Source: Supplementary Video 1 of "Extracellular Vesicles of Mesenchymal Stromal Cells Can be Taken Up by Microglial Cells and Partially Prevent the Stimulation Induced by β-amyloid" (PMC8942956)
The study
The authors isolate extracellular vesicles (EVs) from human adipose stromal cells (ASCs) and from mouse mesenchymal stromal cells, add them to the mouse microglia line BV-2, and test how they interact with the cells and affect responses to β-amyloid aggregates.

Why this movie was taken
To follow labelled human ASC-EVs in live co-culture with BV-2 cells. The file is one panel: brightfield (grey) overlaid with fluorescence (orange). The caption describes two labels, CellTracker Deep Red (vesicle content) and PKH26 (vesicle membrane), and several panels; the orange colour and the text point to PKH26, but no label in the frames confirms it. Widefield inverted microscope, 63x oil objective, 37 °C, 8 % CO2. Scale bar 10 µm. No clock is printed; co-culture lasted up to 5 days, but the frame interval and the time span of this clip are not given. Whether the cells were stimulated is not stated.

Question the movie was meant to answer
Where is the vesicle label relative to the BV-2 cells, and does its distribution change over time?

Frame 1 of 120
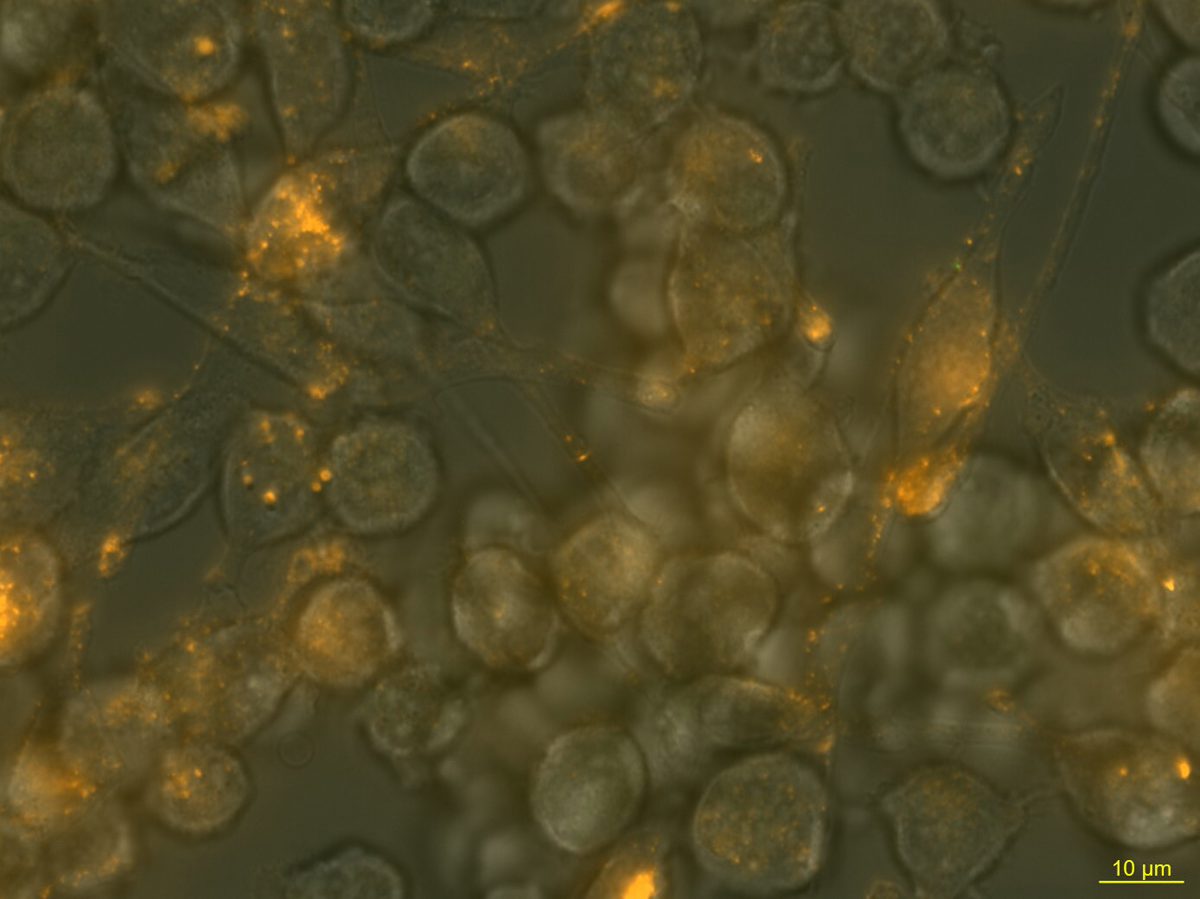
BV-2 microglia, a phagocytic cell line, are growing here with vesicles shed by human adipose stromal cells. The label is probably PKH26, a lipophilic dye in the vesicle membrane, so it reports where that membrane, or dye that has left it, has gone. In other phagocytes, EVs bind the surface, enter by endocytosis or macropinocytosis, and travel through endosomes toward lysosomes, while some may fuse or be recycled. The movie asks where along such a route the label sits and whether it moves.

The culture mixes rounded cells, some piled in layers, with spread or spindle-shaped cells extending thin processes, a mix typical of BV-2. Much of the label is already cell-associated: the open spaces are nearly dark, while puncta dot cell bodies and line processes. Loading is very uneven, with a few cells densely packed and neighbours almost empty, which suggests differences in uptake or exposure. In the close-up, one cell contains discrete round bodies of about 1 µm, far larger than a typical small EV, so they are probably endosomes or lysosomes that have pooled label, though dye or EV aggregates are possible. Widefield blur keeps a single frame from separating internal from surface-bound label; puncta moving with or within cells would help.

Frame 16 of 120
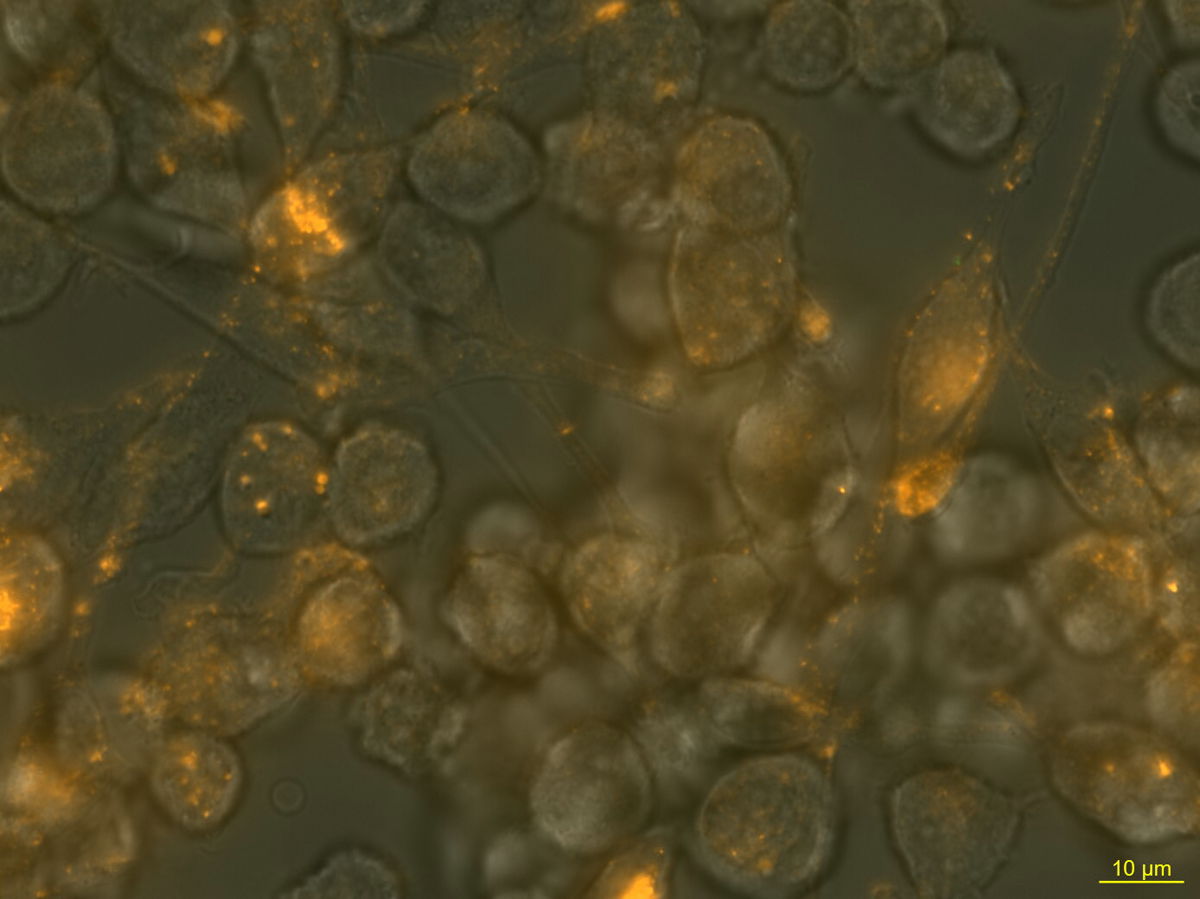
The BV-2 cells are rearranging label they already carry, more than visibly gaining it. The clearest transport is in the long, straight process that runs past the spindle-shaped cell: early in the interval one punctum covers about 6 µm along it in roughly four frames, then stalls. A run and a pause on a fixed track suggest motor-driven carriage on microtubules rather than drift of a surface deposit, though the frame interval is unknown, so no speed can be given.

In the cell with large round bodies, the upper bodies change spacing, while the largest lower one shifts only about 1.5 µm as the whole cell begins to slide in that direction. The small rounded cell below also reshuffles its puncta. Such independent movement favours endosomes or lysosomes over fixed surface label, though widefield cannot exclude the latter.

In the most heavily loaded cell, scattered puncta give way to a compact, elongated cluster, mostly late in the interval. This may be dynein-driven gathering of late endosomes and lysosomes near the nucleus, as known in other cells, but cell reshaping or a focus change could contribute.

A thin membrane fold now reaches into the gap beneath the cell with large bodies. Such ruffles can precede macropinocytosis, but no capture is visible. The paired puncta at that cell's contact with its neighbour stay there, with no transfer seen.

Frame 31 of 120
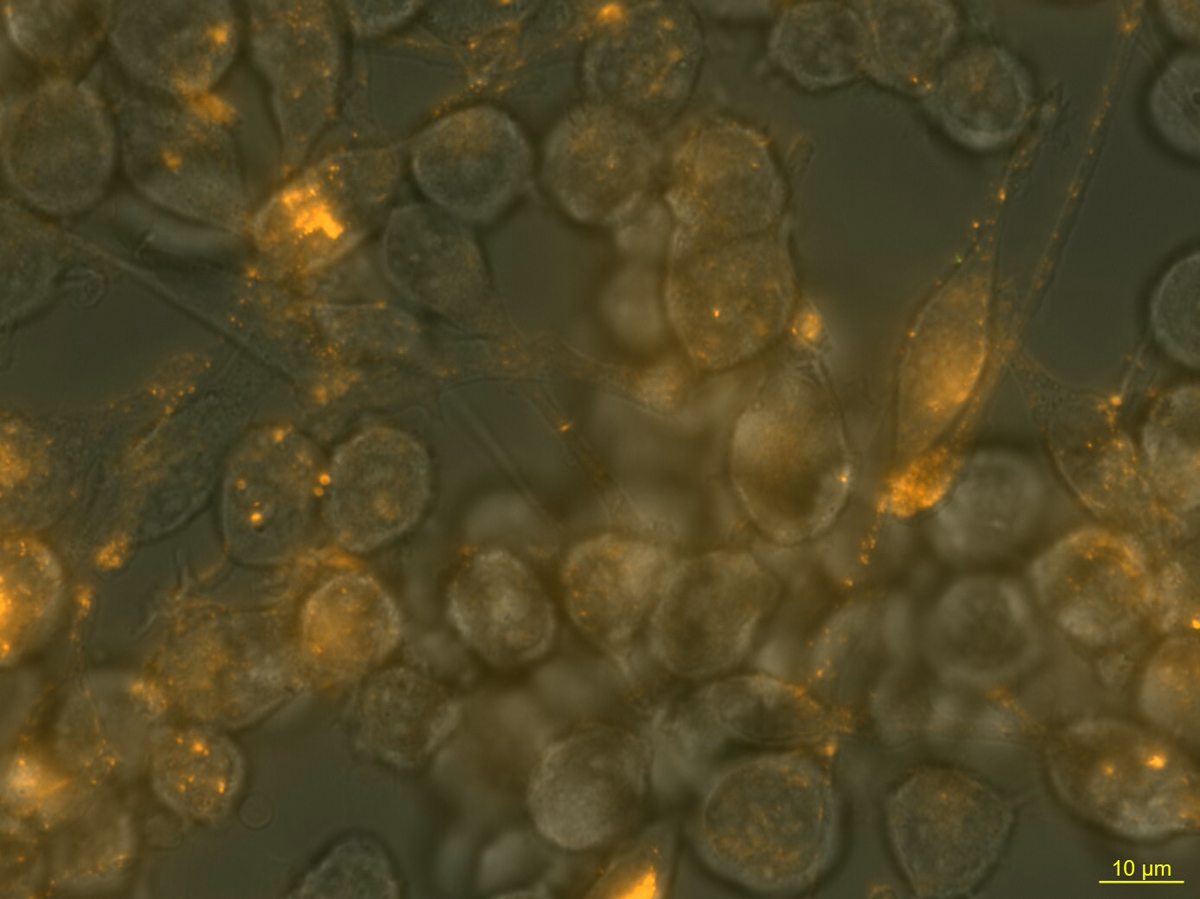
The microglia keep trafficking label they already hold, while one of them throws up a ruffle that closes into a ring. In the gap next to the process at the edge of the flat cell, a straight membrane fold lengthens, curls into a ring about 5 µm across midway through the interval, then shrinks. In other cells, circular ruffles that close can bring in a droplet of medium by macropinocytosis [PMC6304742], so this is a plausible entry route for vesicles. No label is visible in the ring and no internal vesicle is seen to form, so uptake is not shown.

In the cell with large round bodies, a small punctum appears in the interior midway through the interval, about 4 µm from the largest body, and closes to roughly 1.5 µm. The largest body itself shifts about 1.5 µm, mostly carried by the cell as it slides. The steady approach suggests cytoskeletal transport, perhaps an endosome moving toward a lysosome-like compartment. They remain distinct, so fusion is not shown, and widefield could superimpose different depths.

The heavily loaded cell keeps its label in a compact mass. In the spindle-shaped cell, a punctum on the upper process moves about 1.5 µm outward, so label also travels away from the cell body. The fold beneath the cell with large bodies gives way to short projections, without visible capture, and the paired puncta stay at the cell contact.

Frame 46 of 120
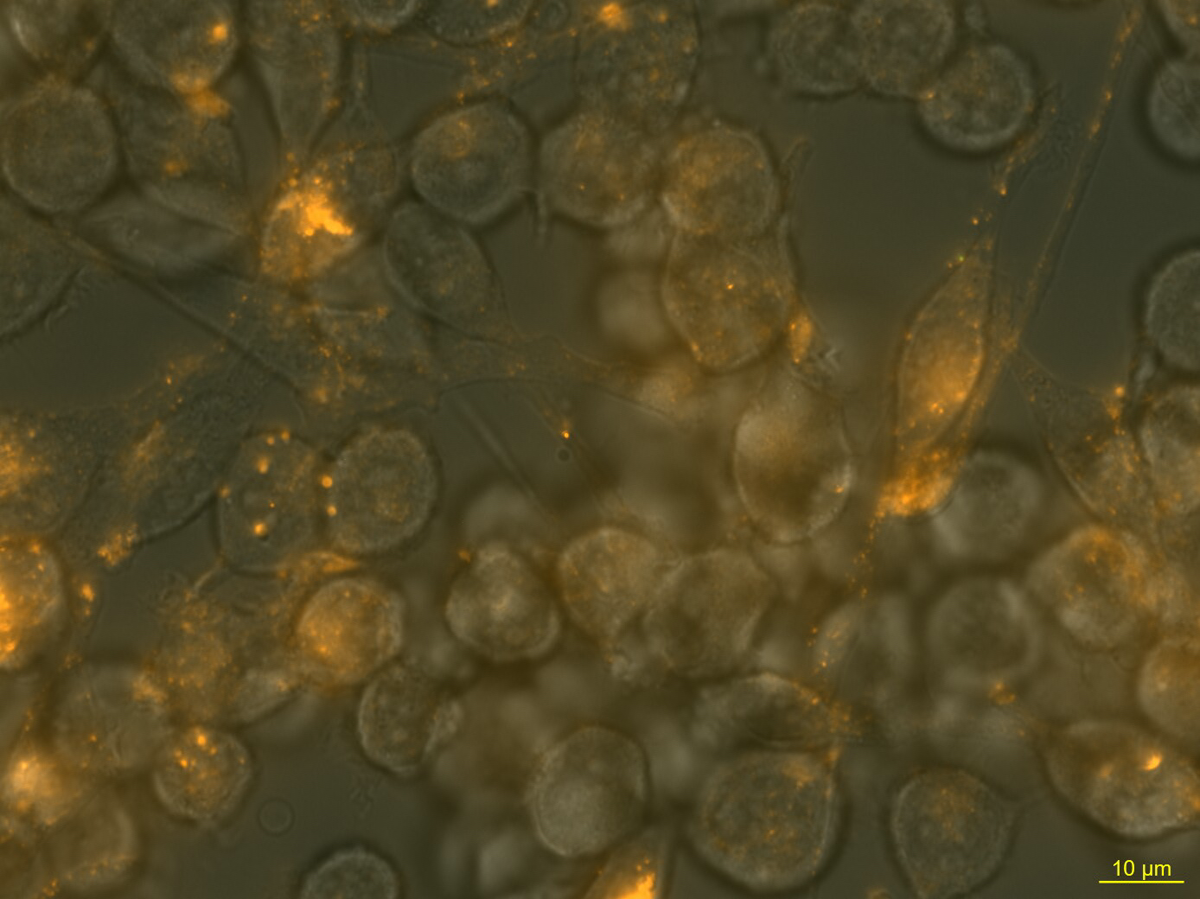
The BV-2 cells keep redistributing label they already hold, and the pair of puncta at the cell contact has now come apart. Their spacing rises from about 1.5 to 3.5 µm, mostly in the middle of the interval, then changes little, so they are separate carriers. Both still lie along the boundary; neither visibly crosses into the neighbour, and widefield cannot say which cell owns them.

In the cell with large round bodies, the label near its top resolves into several distinct bodies, through dispersal, fission or a focus shift. The small punctum that had approached the largest body now lies roughly 3 µm away, if it is the same one, so the earlier approach did not lead to visible fusion and may have been only a transient encounter.

The small rounded cell gathers scattered puncta toward one side, probably by cytoskeletal transport, though cell rotation could do this. The heavily loaded cell keeps its compact mass, consistent with a lasting store. Cell-free spaces still show no obvious influx.

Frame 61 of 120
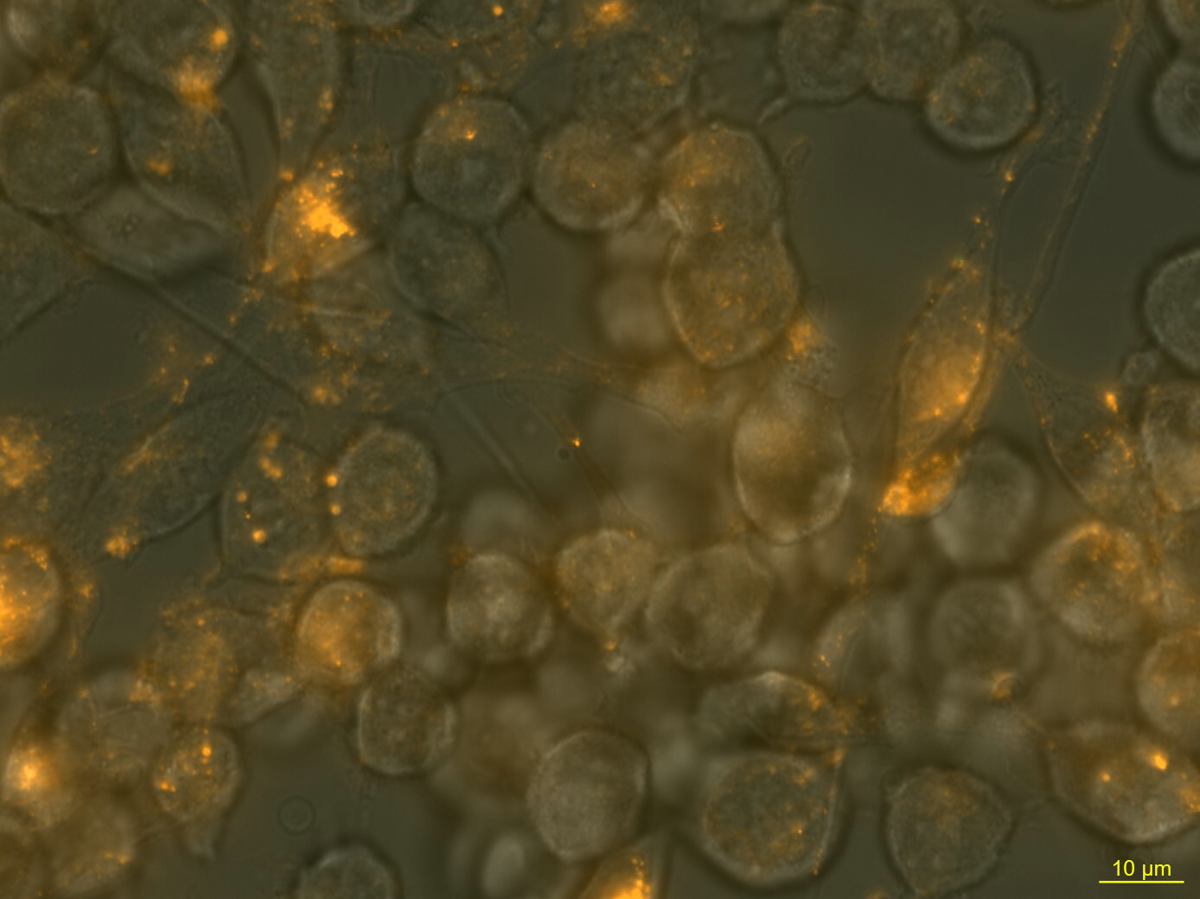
The BV-2 cells keep repositioning the label they hold, and in two cells label moves as the cell changes shape. The small rounded cell shuffles its puncta, then late in the interval loses its round outline and puts out a short projection from its lower side. Its label, earlier gathered toward one side, now forms two groups, so that gathering was temporary. Cytoskeletal remodelling probably moves the compartments, though cell rotation could contribute.

In the cell with large round bodies, the upper bodies crowd together, then form a short row as that end of the cell narrows. Individual bodies become hard to resolve, so clustering is as likely as fusion. One peripheral body moves about 2 µm inward, favouring an internal carrier, while the largest stays put. The small punctum, if the same one, swings around the largest body but remains separate.

The boundary pair stays about 3.5 µm apart, with no transfer. The heavily loaded cell keeps its mass, and the gaps show no clear influx.

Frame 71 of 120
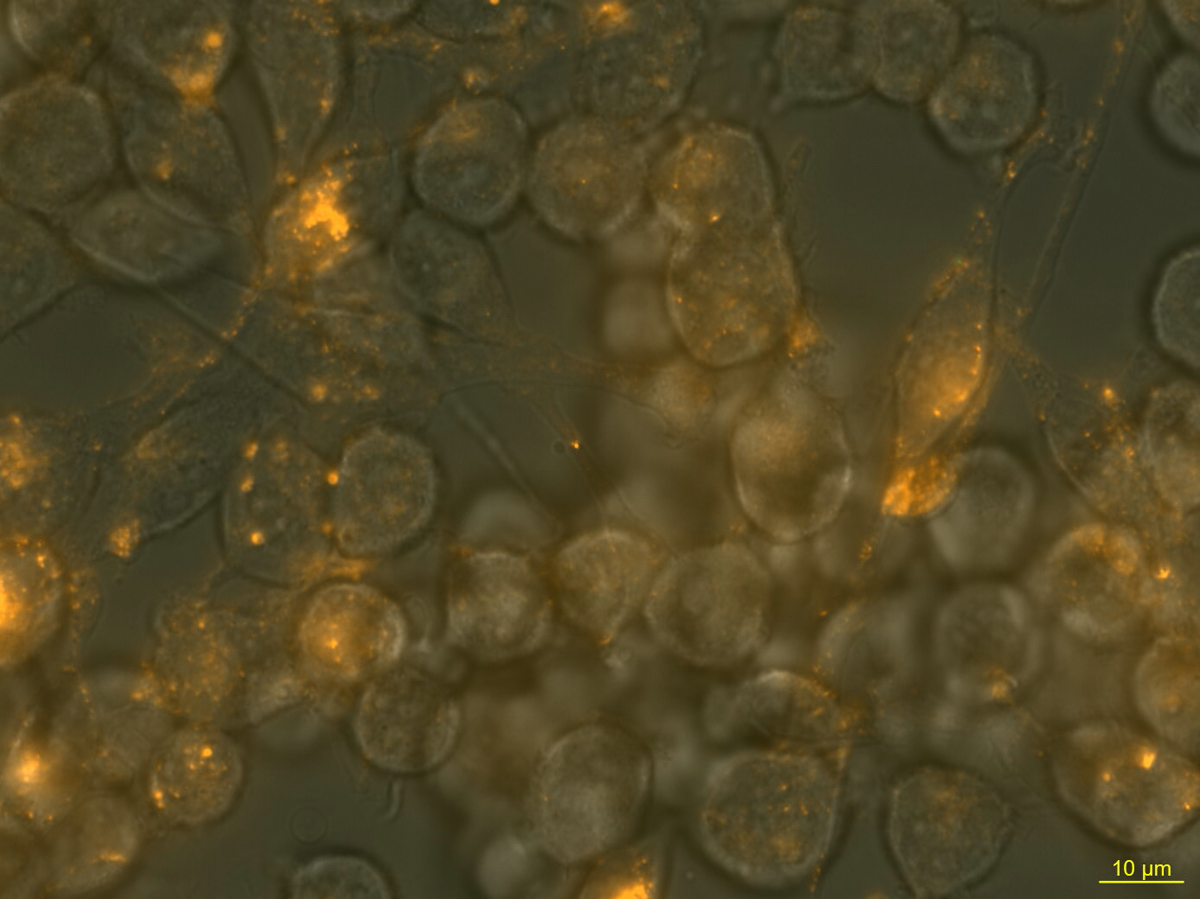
The BV-2 cells keep their label mobile, and the crowding in the cell with large round bodies proves reversible. Its upper row first spreads into an arc under the cell edge, then breaks into separate bodies, some lower along the side away from the rounded neighbour. This favours the earlier crowding having been reversible clustering of endosomes or lysosomes rather than lasting fusion. The largest body barely moves, while the small punctum beside it is lost from view early, through focus change, dispersal or fusion.

At the cell contact, the lower punctum slides along the boundary, mostly mid-interval, widening the gap from about 3.5 to nearly 6 µm. It also dims, probably by leaving focus, though loss of label is possible; transfer is not shown.

The small rounded cell withdraws its projection and rounds up, with its label still in separate groups, so that shape change was transient. The heavily loaded cell retains its store, and the open gaps still show no clear influx.

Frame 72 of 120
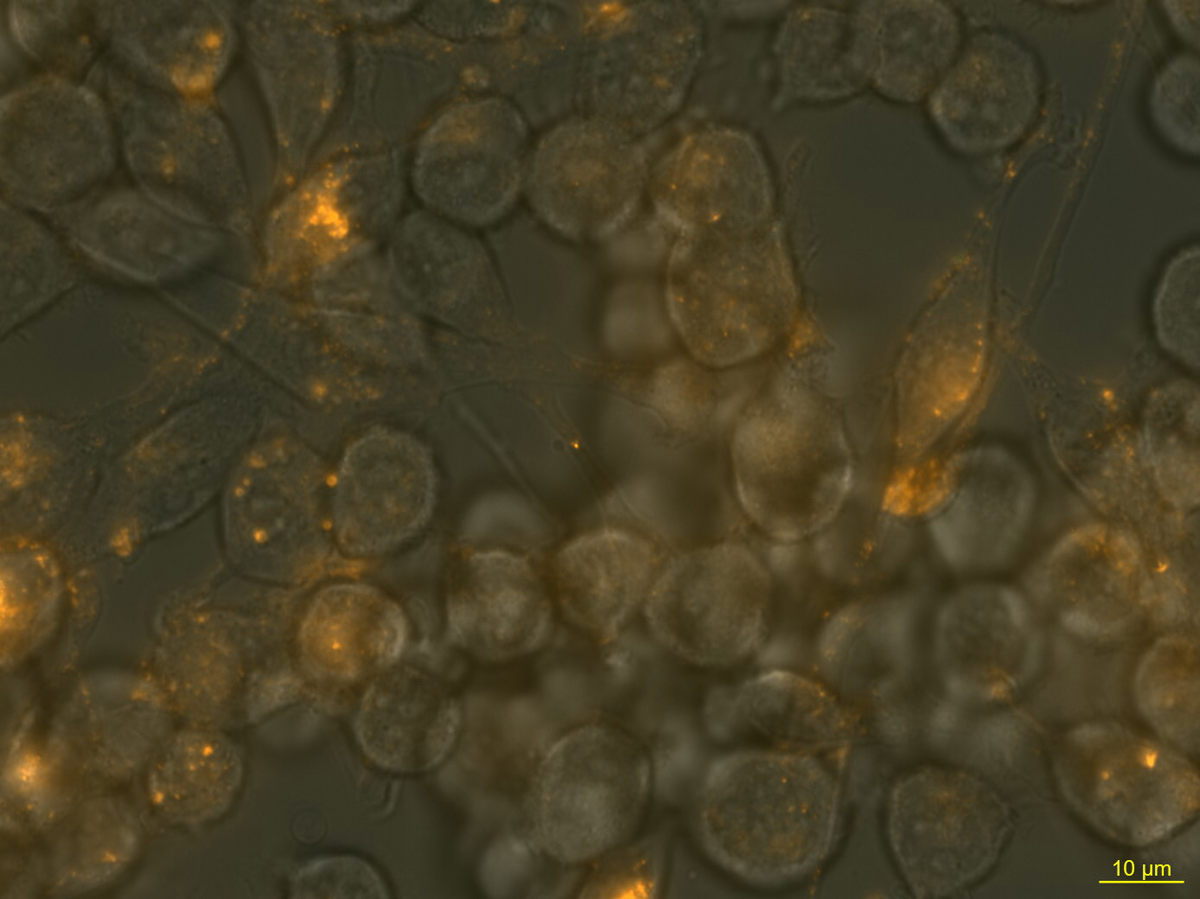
The BV-2 cells hold nearly the same label distribution over this single step, so most labelled compartments move little between consecutive frames. The spindle-shaped cell keeps its row of puncta along one side of the cell body, its label-rich lower end and the small group beyond it. That pattern probably reflects compartments docked or moving slowly along the cytoskeleton, although puncta on the cell surface could look the same.

In the cell with large round bodies, the upper bodies shift by only about 1–1.5 µm while the largest stays in place, a continuation of the local reshuffling rather than a new direction of transport. The separated boundary puncta remain at the cell contact, with no transfer visible. The heavily loaded cell keeps its store. All label and the empty gaps dim together in this one step while the brightfield stays the same, so this is a change of imaging or display level, not loss, degradation or release of label, and brightness before and after it cannot be compared.

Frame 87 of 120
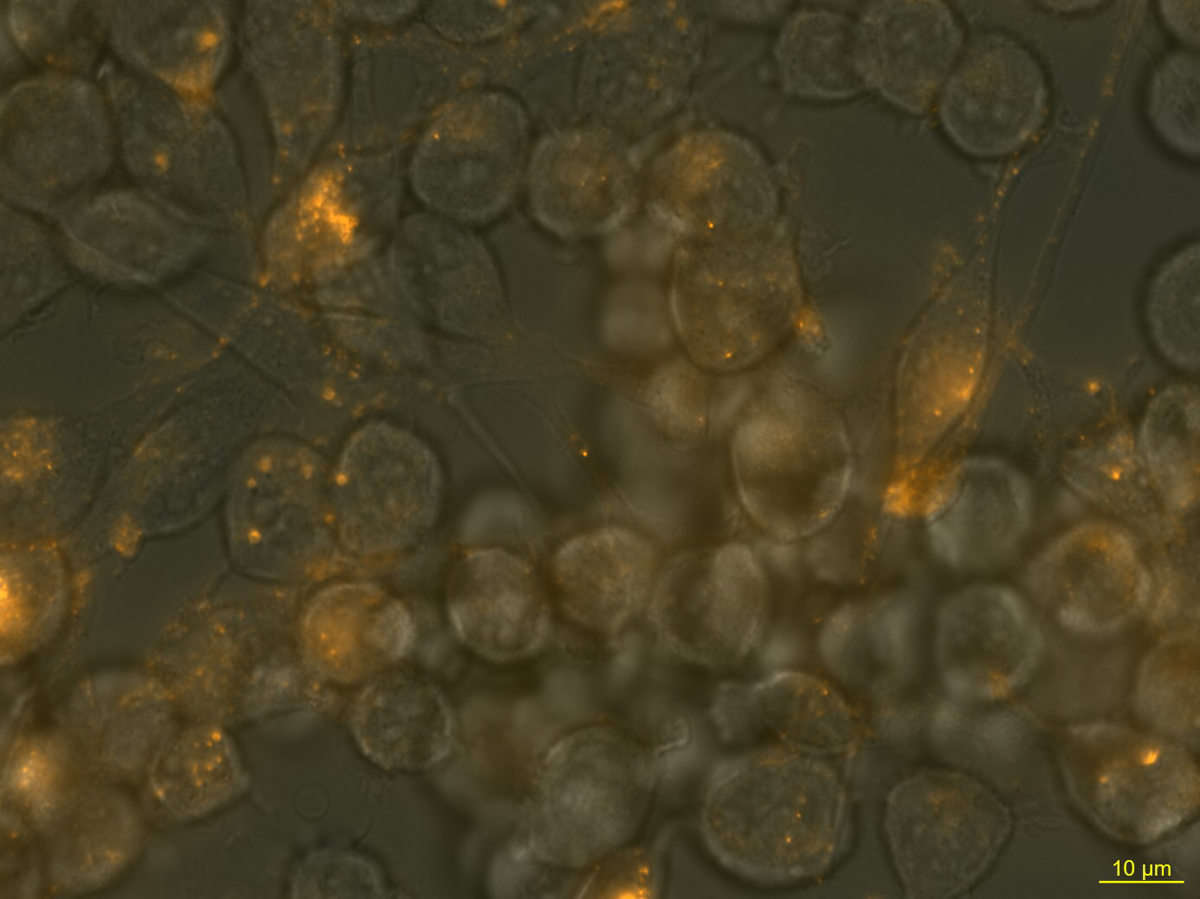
The BV-2 cells keep their label mobile, and the boundary pair now gives a hint about ownership. The upper punctum drifts about 1 µm toward the rounded neighbour, mostly late, and overlaps that cell's edge, while the lower one creeps back about 0.8 µm along the boundary toward it. The upper punctum may therefore be attached to or inside the neighbour, but such small shifts at overlapping edges do not demonstrate transfer.

In the cell with large round bodies, the upper bodies bunch together, fade from focus, then reappear spread beneath the upper edge. This repeated gathering and dispersal fits reversible endosome or lysosome transport, while the largest body shows little net movement, perhaps tethered or simply slow.

The small rounded cell becomes angular again, bulging toward the open gap. Its label, which had sat mainly in its upper half, spreads downward and about 1 µm toward that bulging side. Its recurrent reshaping probably reflects actin remodelling that carries compartments along. The heavily loaded cell keeps its store, now resolved into more separate puncta, and the gaps still show no clear influx, so redistribution remains the main visible change.

